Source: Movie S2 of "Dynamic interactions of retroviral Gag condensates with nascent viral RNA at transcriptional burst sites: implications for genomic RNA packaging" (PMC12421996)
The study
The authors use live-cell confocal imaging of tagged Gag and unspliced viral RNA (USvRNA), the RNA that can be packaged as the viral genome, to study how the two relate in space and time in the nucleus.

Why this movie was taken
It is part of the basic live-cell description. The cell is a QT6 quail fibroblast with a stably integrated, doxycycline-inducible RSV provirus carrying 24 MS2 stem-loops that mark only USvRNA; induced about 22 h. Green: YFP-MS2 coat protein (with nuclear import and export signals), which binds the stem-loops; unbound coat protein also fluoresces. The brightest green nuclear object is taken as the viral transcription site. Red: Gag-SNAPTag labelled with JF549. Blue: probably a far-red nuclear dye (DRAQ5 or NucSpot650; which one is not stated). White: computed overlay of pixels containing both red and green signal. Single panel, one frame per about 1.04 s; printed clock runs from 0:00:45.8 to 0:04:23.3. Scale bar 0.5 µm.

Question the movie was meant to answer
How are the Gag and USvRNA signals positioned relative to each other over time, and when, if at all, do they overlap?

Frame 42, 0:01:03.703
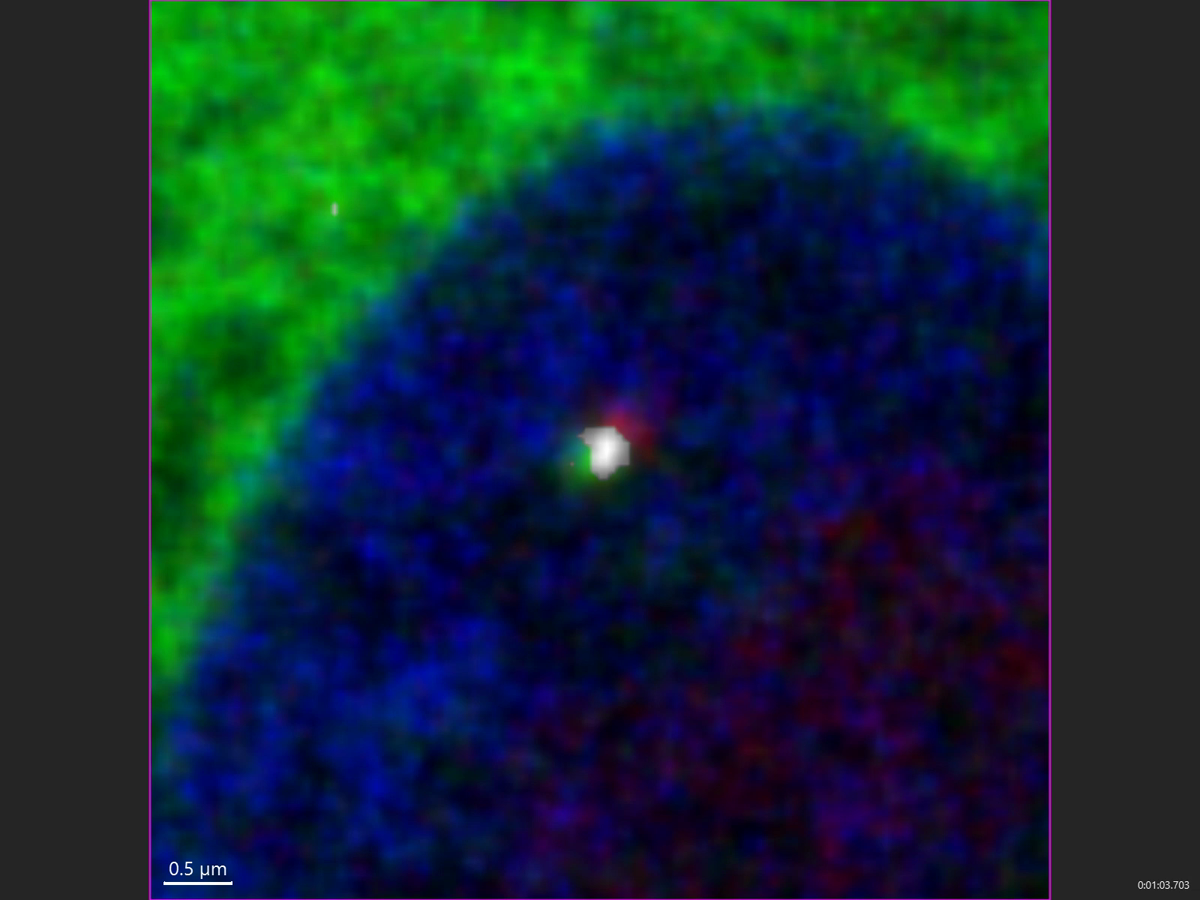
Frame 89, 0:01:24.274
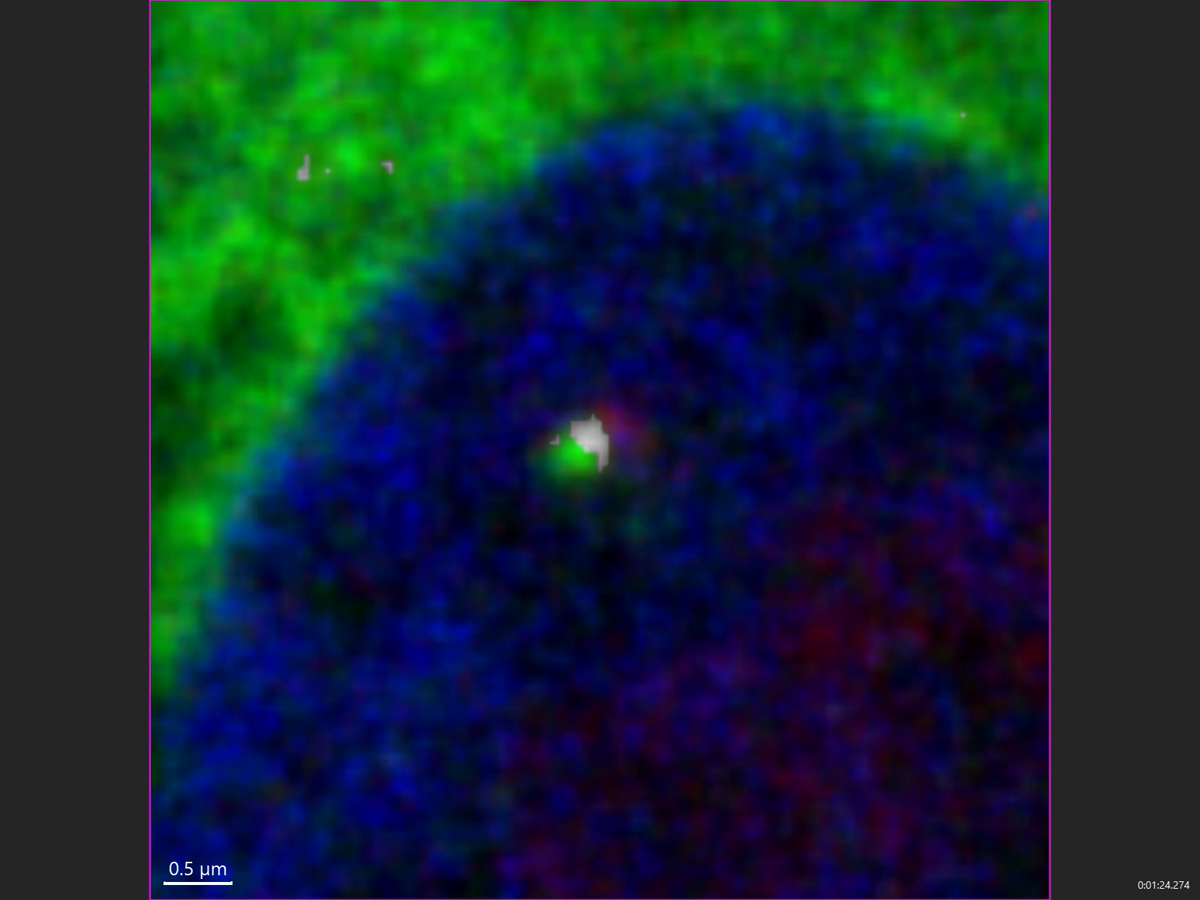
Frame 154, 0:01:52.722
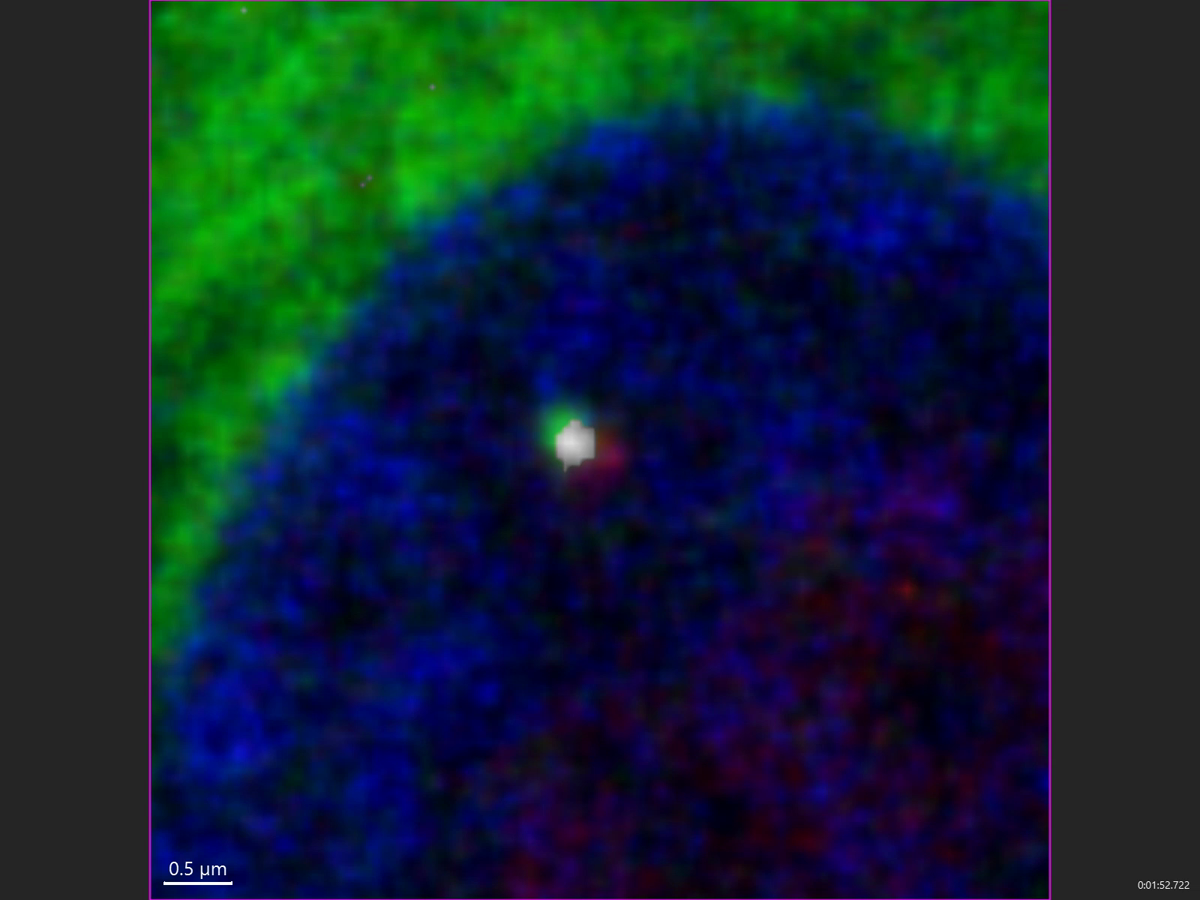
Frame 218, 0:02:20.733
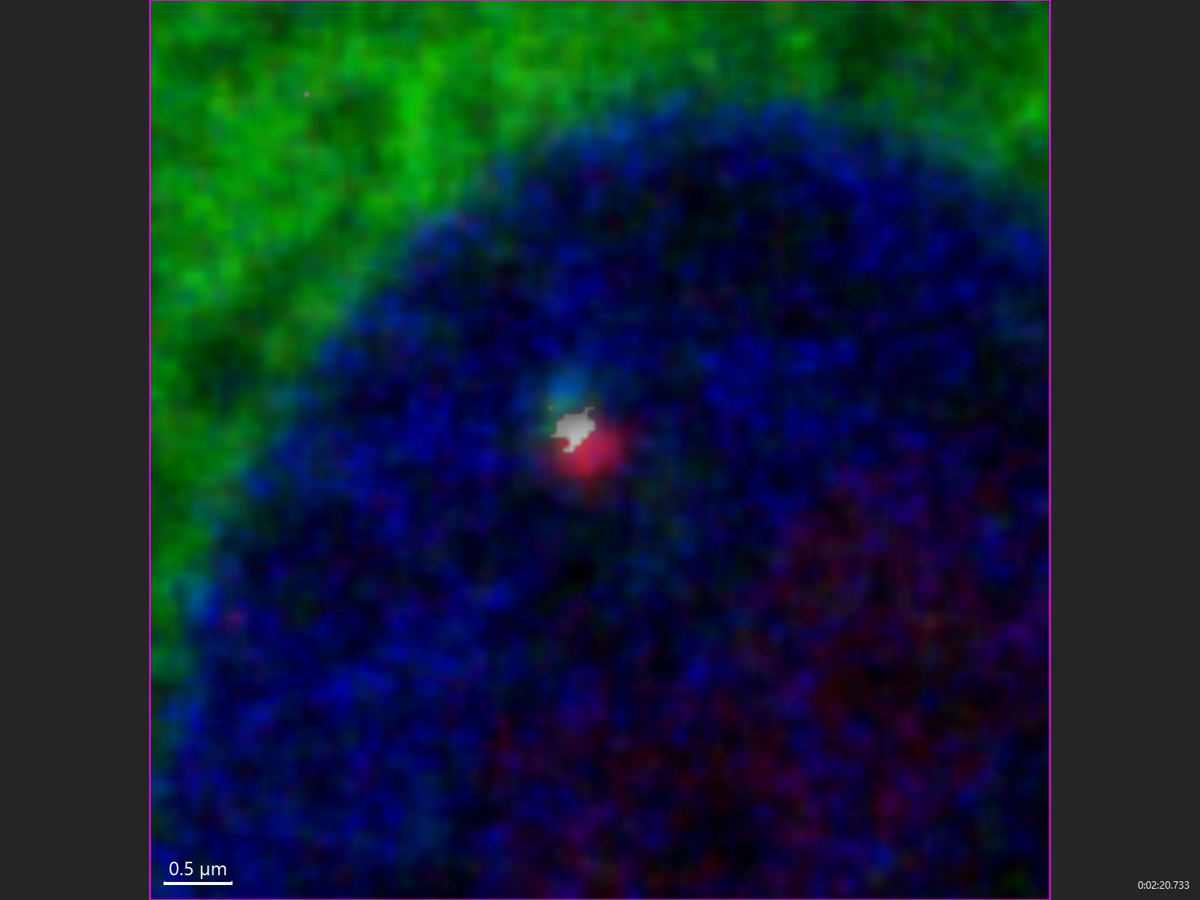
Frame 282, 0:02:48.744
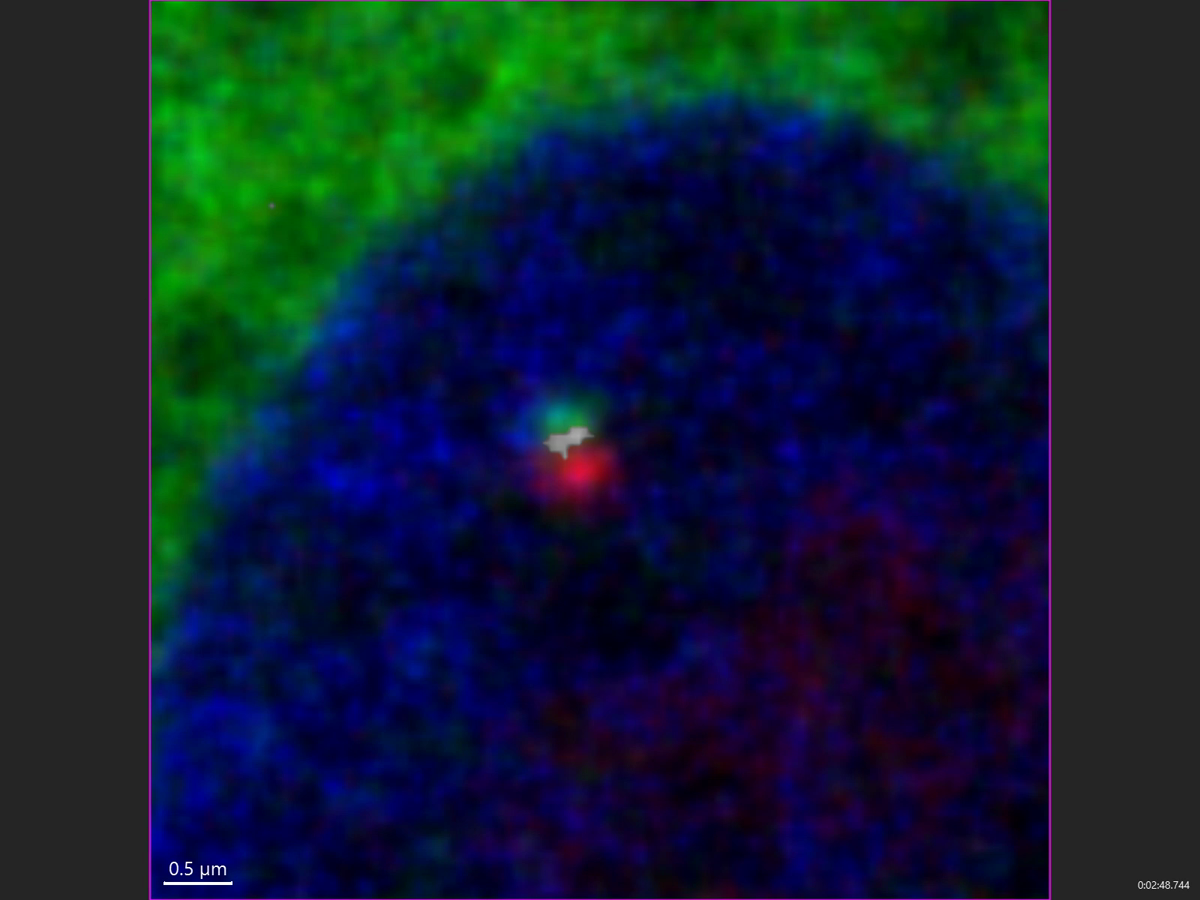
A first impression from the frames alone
Gag explores only part of the space around the transcription site and rarely or never settles on its peripheral side. Seen: in the sampled frames after capture, Gag's free edge lies along the envelope or slightly outward (frames 29, 42, 86, 100), then on the interior-facing flank (114-214), then directly interior (256-441). It returns to an interior-lateral flank by 469-498. No settled frame shows Gag between the USvRNA and the nearest nuclear envelope; frame 15, during the crossing, is ambiguous. The direction drifts slowly round and then partly back instead of jumping at random. Inference: the accessible volume is a sector, as expected if chromatin blocks the peripheral side, if nascent RNA loops out on one side of the provirus, or if Gag is anchored to a second structure on the interior side. This goes beyond 'tether or pocket' because a freely flexible tether should let Gag visit all sides.

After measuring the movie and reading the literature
Viral protein does reach the supposedly avoided side
In this short clip a viral protein droplet stays off the nuclear-edge side of the spot where viral RNA is made, but the longer recording of the same cell and images of three other cells show droplets on that side, so no forbidden zone is demonstrated.

What the claim most needs, 3D tracks in many cells with a chromatin or provirus label, cannot be run on these movies. The tests that can be run go against a forbidden sector.

The first reader saw a Gag condensate staying off the nuclear-edge side of the viral transcription site and proposed that only part of the surrounding space is open to it. Movie S2 is a time-cropped zoom of Movie S1: same cell, mirrored, without the white overlay, and longer. Tracking in both gives the same displacements (r = 0.985 and 0.994), so S1 is a direct test.

Inside the S2 window the observation stands. With the foci apart, Gag is within 45 degrees of the nearest in-plane rim direction in 0 of 193 frames, and within 90 degrees in 10.

Outside it, Gag reaches that side. In the first 15 frames of S1 all 15 lie within 90 degrees of outward and 8 within 45. From frame 277, about 24 s after S2 ends, all 22 remaining frames lie within 90 degrees, though only 3 within 45, and the burst is fading. The unvisited sector shrinks from 177 to 45 degrees.

One result goes the other way. Over the whole track Gag is still mostly interior: 11 of 280 separated frames lie within 45 degrees of outward and 52 within 90. "Rarely directly peripheral" is therefore true of this cell. Isotropic wandering with the measured persistence gives so low a share in 4-9% of runs for a preset direction and 26-48% for a direction picked afterwards. With faster wandering (15 s) it is about 1% and 6-7%. A real inward skew in this one cell remains possible, as does a small colour-registration offset.

It is not a general rule. In the second measured cell, Movie S3, Gag is within 45 degrees of outward in 56 of 57 late separated frames (Fig 2A). Fig 4A shows Gag rim-side of another burst, and Fig 6C shows one condensate interior and another rim-side of the same burst, by eye.

"Peripheral side" is also weakly defined here (inference): the in-plane rim is about 1.8 um away, but the paper's 3D data put bursts within 1 um of the rim, so the nearest envelope may be out of plane.

The paper plots distance, not angle. Different particle movement at nuclear periphery and interior is known. Seen: an inward skew in one track, with rim-side visits. Untested: any cause. A barrier is not needed to explain it.

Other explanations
1. Real interior bias or off-centre anchor in this one cell, about 22%. For: 228/280 separated frames beyond 90 deg, mean vector off-centre by about 9 px, preset-direction simulations 4-9%. Against: direction chosen after looking; two rim-side visits.
2. General barrier on the peripheral side, <3%. For: the S2 clip only. Against: rim-side Gag in S1, S3 and Fig 2A, Fig 4A at 173 s, Fig 6C Gag 3.
3. White overlay creating the empty sector, <3%. Against: unmasked S1 gives the same vectors.
4. Fixed red-green registration offset, cannot be excluded up to about the 9 px mean; no bead data seen. It could add bias but not the wandering.
5. Out-of-plane movement: not testable, no z series in the live data.

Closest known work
PMC12421996 (source; opened): same cell and tracks; distance and kissing reported, topology raised as a block between bursts; no angle relative to the rim. PMC12254321 (opened by keyword): probe particles move differently at nuclear periphery and interior, linked to chromatin density; no Gag, transcription site or angular sector. Not opened, title and opening only: PMC7157774 (Gag with unspliced RNA in the nucleus) and PMC8673650 (marginalised chromatin restricts herpes capsids). What is left as new: only an unproven inward skew in one cell.

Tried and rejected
Masked Gaussian fits in S2, to test whether the overlay biases angles: it does not. First S1 ring-tracking script returned nothing and was rewritten. First S3 rim segmentation failed and its figures are discarded; redone with a convex hull and checked against direction from the nuclear centre. S7 and S8 automated angles are not used: the S8 mask filled the field and S7 picks were often at the search limit or under the white mask. S1 after frame 298 not used: no burst ring. My first draft said the pattern simply fails outside the clip; the recount shows most of the full track is still interior, so that is narrowed. Five literature searches; no angular analysis of this kind seen among titles and openings.

